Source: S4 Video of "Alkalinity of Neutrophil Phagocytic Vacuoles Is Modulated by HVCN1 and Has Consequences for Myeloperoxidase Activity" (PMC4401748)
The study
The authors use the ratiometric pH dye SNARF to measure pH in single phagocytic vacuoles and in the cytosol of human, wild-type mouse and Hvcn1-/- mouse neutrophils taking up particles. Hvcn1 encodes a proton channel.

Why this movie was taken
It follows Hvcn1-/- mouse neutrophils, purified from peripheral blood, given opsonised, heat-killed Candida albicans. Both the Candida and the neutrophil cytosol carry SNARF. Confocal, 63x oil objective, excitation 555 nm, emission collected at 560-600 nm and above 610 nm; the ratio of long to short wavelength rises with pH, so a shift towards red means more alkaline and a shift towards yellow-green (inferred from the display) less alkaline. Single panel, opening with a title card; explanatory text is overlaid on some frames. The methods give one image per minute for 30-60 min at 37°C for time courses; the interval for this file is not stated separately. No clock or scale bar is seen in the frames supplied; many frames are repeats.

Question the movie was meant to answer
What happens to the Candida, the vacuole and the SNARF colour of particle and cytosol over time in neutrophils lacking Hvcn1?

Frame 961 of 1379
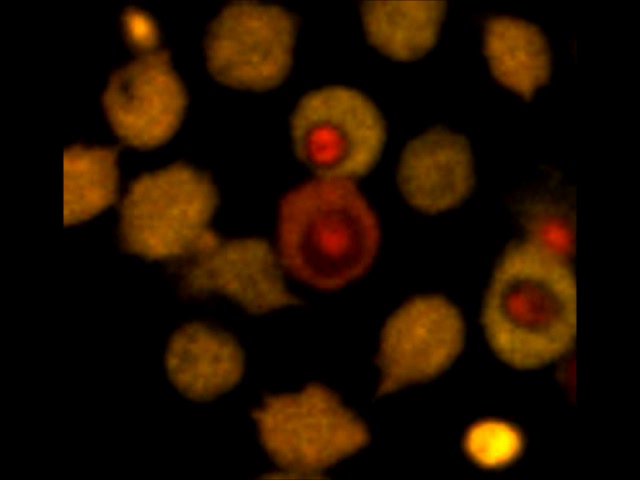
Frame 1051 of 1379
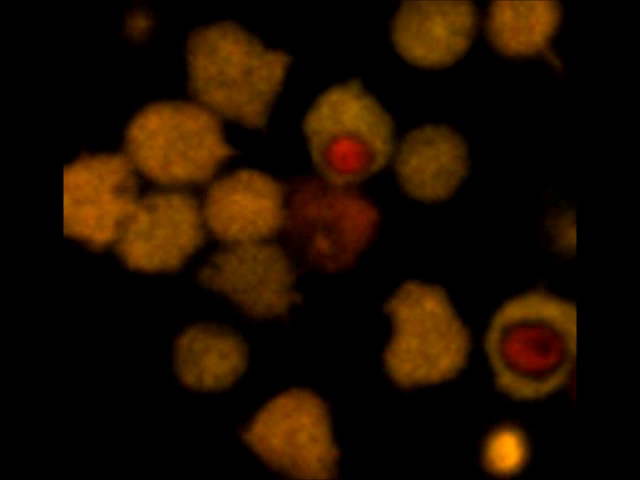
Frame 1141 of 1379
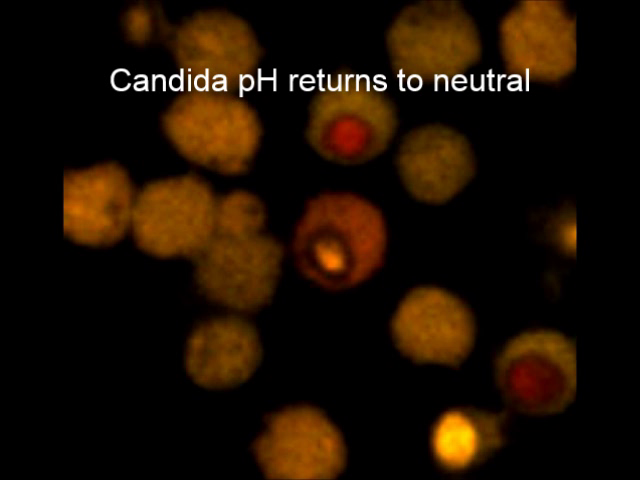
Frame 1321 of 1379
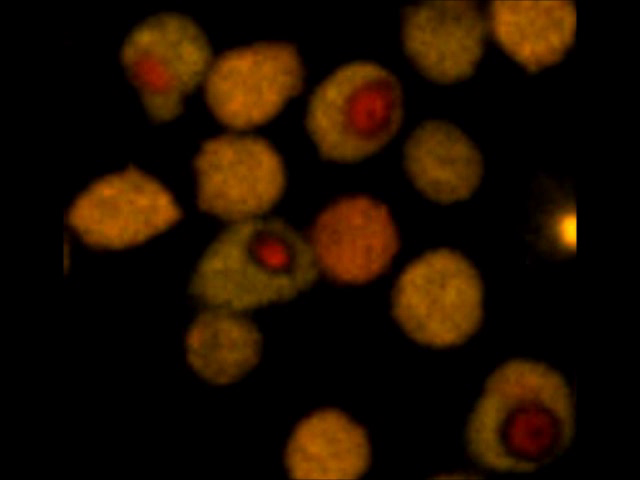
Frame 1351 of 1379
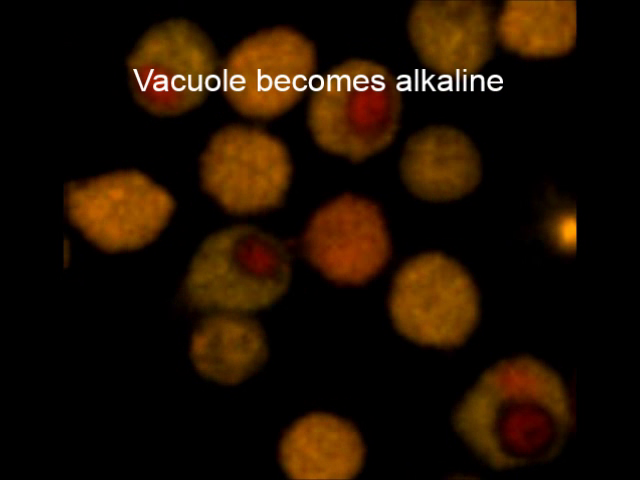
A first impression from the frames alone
The deflated vacuole stays neutral for many images, yet the same yeast turns alkaline within about one image in a new cell. Seen: after the swollen alkaline vacuole is lost (by about 1021-1042), the yeast sits in a compact SNARF-poor space inside the central cell from about 1081 to 1235 and never turns alkaline again. Once inside the neighbour it goes from low ratio (1312) to strongly high ratio (1321). Inference: the yeast and its dye still work, so the old compartment must have stopped alkalinising. Either NOX2 was off or lost from its membrane, or the space stayed open to the medium outside this optical plane. The authors label the neutral phase, but the contrast between a spent vacuole and a yeast that is still a good stimulus is not explained in the background.

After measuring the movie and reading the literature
A yeast stays neutral until its re-engulfment
In one mouse neutrophil lacking a proton channel, an engulfed yeast lost its extreme alkalinity, stayed near-neutral for six images in its old cell, and turned alkaline within one image of entering a neighbour; the old compartment may have been open to the outside, but this was not tested.

What cannot be settled comes first: no tool here tests whether the neutral compartment was open or whether its oxidase had stopped. Those explanations are inference from one cell in one optical plane.

Neutrophils without the proton channel Hvcn1 drive their vacuoles very alkaline. In this movie one swollen vacuole collapses and its yeast later enters a neighbour. The first reader's observation holds. The file contains 44 images, each shown for about 30 frames. The yeast's display ratio is 10.8 just before collapse, then 2.4 falling to 2.0 over six of six images in the old cell, 1.87 on entering the neighbour, and 7.9 and 10.0 in the next two. Its size matches from the neutral phase onward. Across the collapse it leaves the plane for two images and looks larger beforehand, so identity there is likely but unproven. A one-image rise is ordinary: another yeast in this movie goes from 2.2 to 7.2.

The cytosolic dye stays out of the neutral space, and the yeast approaches the ratio of free yeasts. It does not quite reach it: all six readings in the old cell lie above the free-yeast range, which overlap with cytosol or a slow leak could explain. I favour a space that had failed to stay closed, at about 60%.

Video S3 offers a comparison. Of seven automatic alkaline-to-neutral candidates, three return to alkaline in the same cell within one or two images; one stays neutral about eight images and then turns alkaline; three are unclear. Losing alkalinity is therefore not proof of a spent vacuole.

The main rival is an impaired oxidase, raised by the authors. A second cell with alkaline cytosol in S3 loses yeast alkalinity slowly, from 8.2 to 2.2, which fits. Against it, in both such cells the yeast stayed strongly alkaline for several images after the cytosol had changed, and the S3 yeast rises slightly at the end. I lower the oxidase-loss reading accordingly.

The source captions every step, and its Methods say ruptured vacuoles release yeasts that revert to extracellular levels. Fig 3G plots traces that fall to about pH 7, at least one recovering. I did not find the dwell discussed in what I read; Figs 1, 2, 5, 6 and S1-S6 were not opened. The nearest opened paper, PMC12444860, reports neutrophil phagosomes that reopen, reclose and recapture cargo. What remains new is small: a pH-colour record of one yeast across two Hvcn1-/- cells.

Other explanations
(1) Sealed vacuole with impaired or lost oxidase, about 25%. For: the authors say the extreme conditions could impair the oxidase; S3 cell A, with alkaline cytosol, falls slowly (8.22 at image 35 to 2.20 at 42), and DPI reverses alkalinity over minutes in human cells (Fig 4C). Against: in both alkaline-cytosol cells followed (2 of 2) the yeast stayed strongly alkaline while the cytosol was already alkaline (focal images about 19-31; cell A images 31-35), so alkaline cytosol alone did not stop alkalinisation; cell A ticks up to 2.78 in its last image; after DPI human intracellular yeasts look bright yellow (acidic; S2), unlike the focal yeast, but species and display differ.
(2) A different yeast after the two-image gap, about 8%: size and brightness differences above leave this open. It would remove the contrast with the old vacuole's earlier alkalinity.
(3) Space open to the cytosol, about 5%: dye is excluded and colours differ, but yeast and cytosol dyes have different calibrations (Fig 3D).
(4) Focus, bleaching, clipping or display scaling, about 2%: the 4-5 fold ratio change is not shared by neighbours.

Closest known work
Nearest opened: PMC12444860 (passages): zebrafish and human neutrophil phagosomes that stay unsealed or reopen and reclose, with expelled bacteria often re-phagocytosed. Same: loss of closure and recapture. Different: bacteria and beads, no Hvcn1 loss, no SNARF alkaline flashes. Left as new: only a per-image alkaline/neutral/alkaline record of one yeast across two Hvcn1-/- cells, plus 3 same-cell flashes in S3, with opening not shown.
PMC4401748 (source, opened in part): captions the same event. PMC5564471 (opened, passages): same group; describes this video as uptake, release and return of colour. PMC5329019 (opened, passages): incomplete closure as a reason for less alkaline vacuoles; some vacuoles become more acidic within 30 min. PMC6734394 (opened, passages): neutrophils expel Cryptococcus without lysis in about 5% of cells. PMC6746390 (opened, passages): neutrophil-to-neutrophil drop-off and reuptake of conidia. PMC3430864 (not opened, search abstract): Candida expulsion from macrophages.

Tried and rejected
S4 as a crop of S3: template matching gave at best 0.46 at inconsistent positions; treated as separate fields, independence not proven. Of 7 S3 candidates, (634,387), (609,334) and (507,473) are edge, defocused or unclear and are not counted as recoveries; (126,420) is reported separately as a long neutral hold. S3 cell B has a second yeast entering, so particle identity is uncertain. Automatic trace for cell D was poorly centred throughout, and for cell E before image 39; only E images 39-41 are used, supported by the strips. Cytosol values for cell B were contaminated by red haze. Other S3 cells that look alkaline in the cytosol were seen but not followed, so 2 is not a complete count. Absolute pH was not derived because display gain is unknown and bright yeasts are clipped.

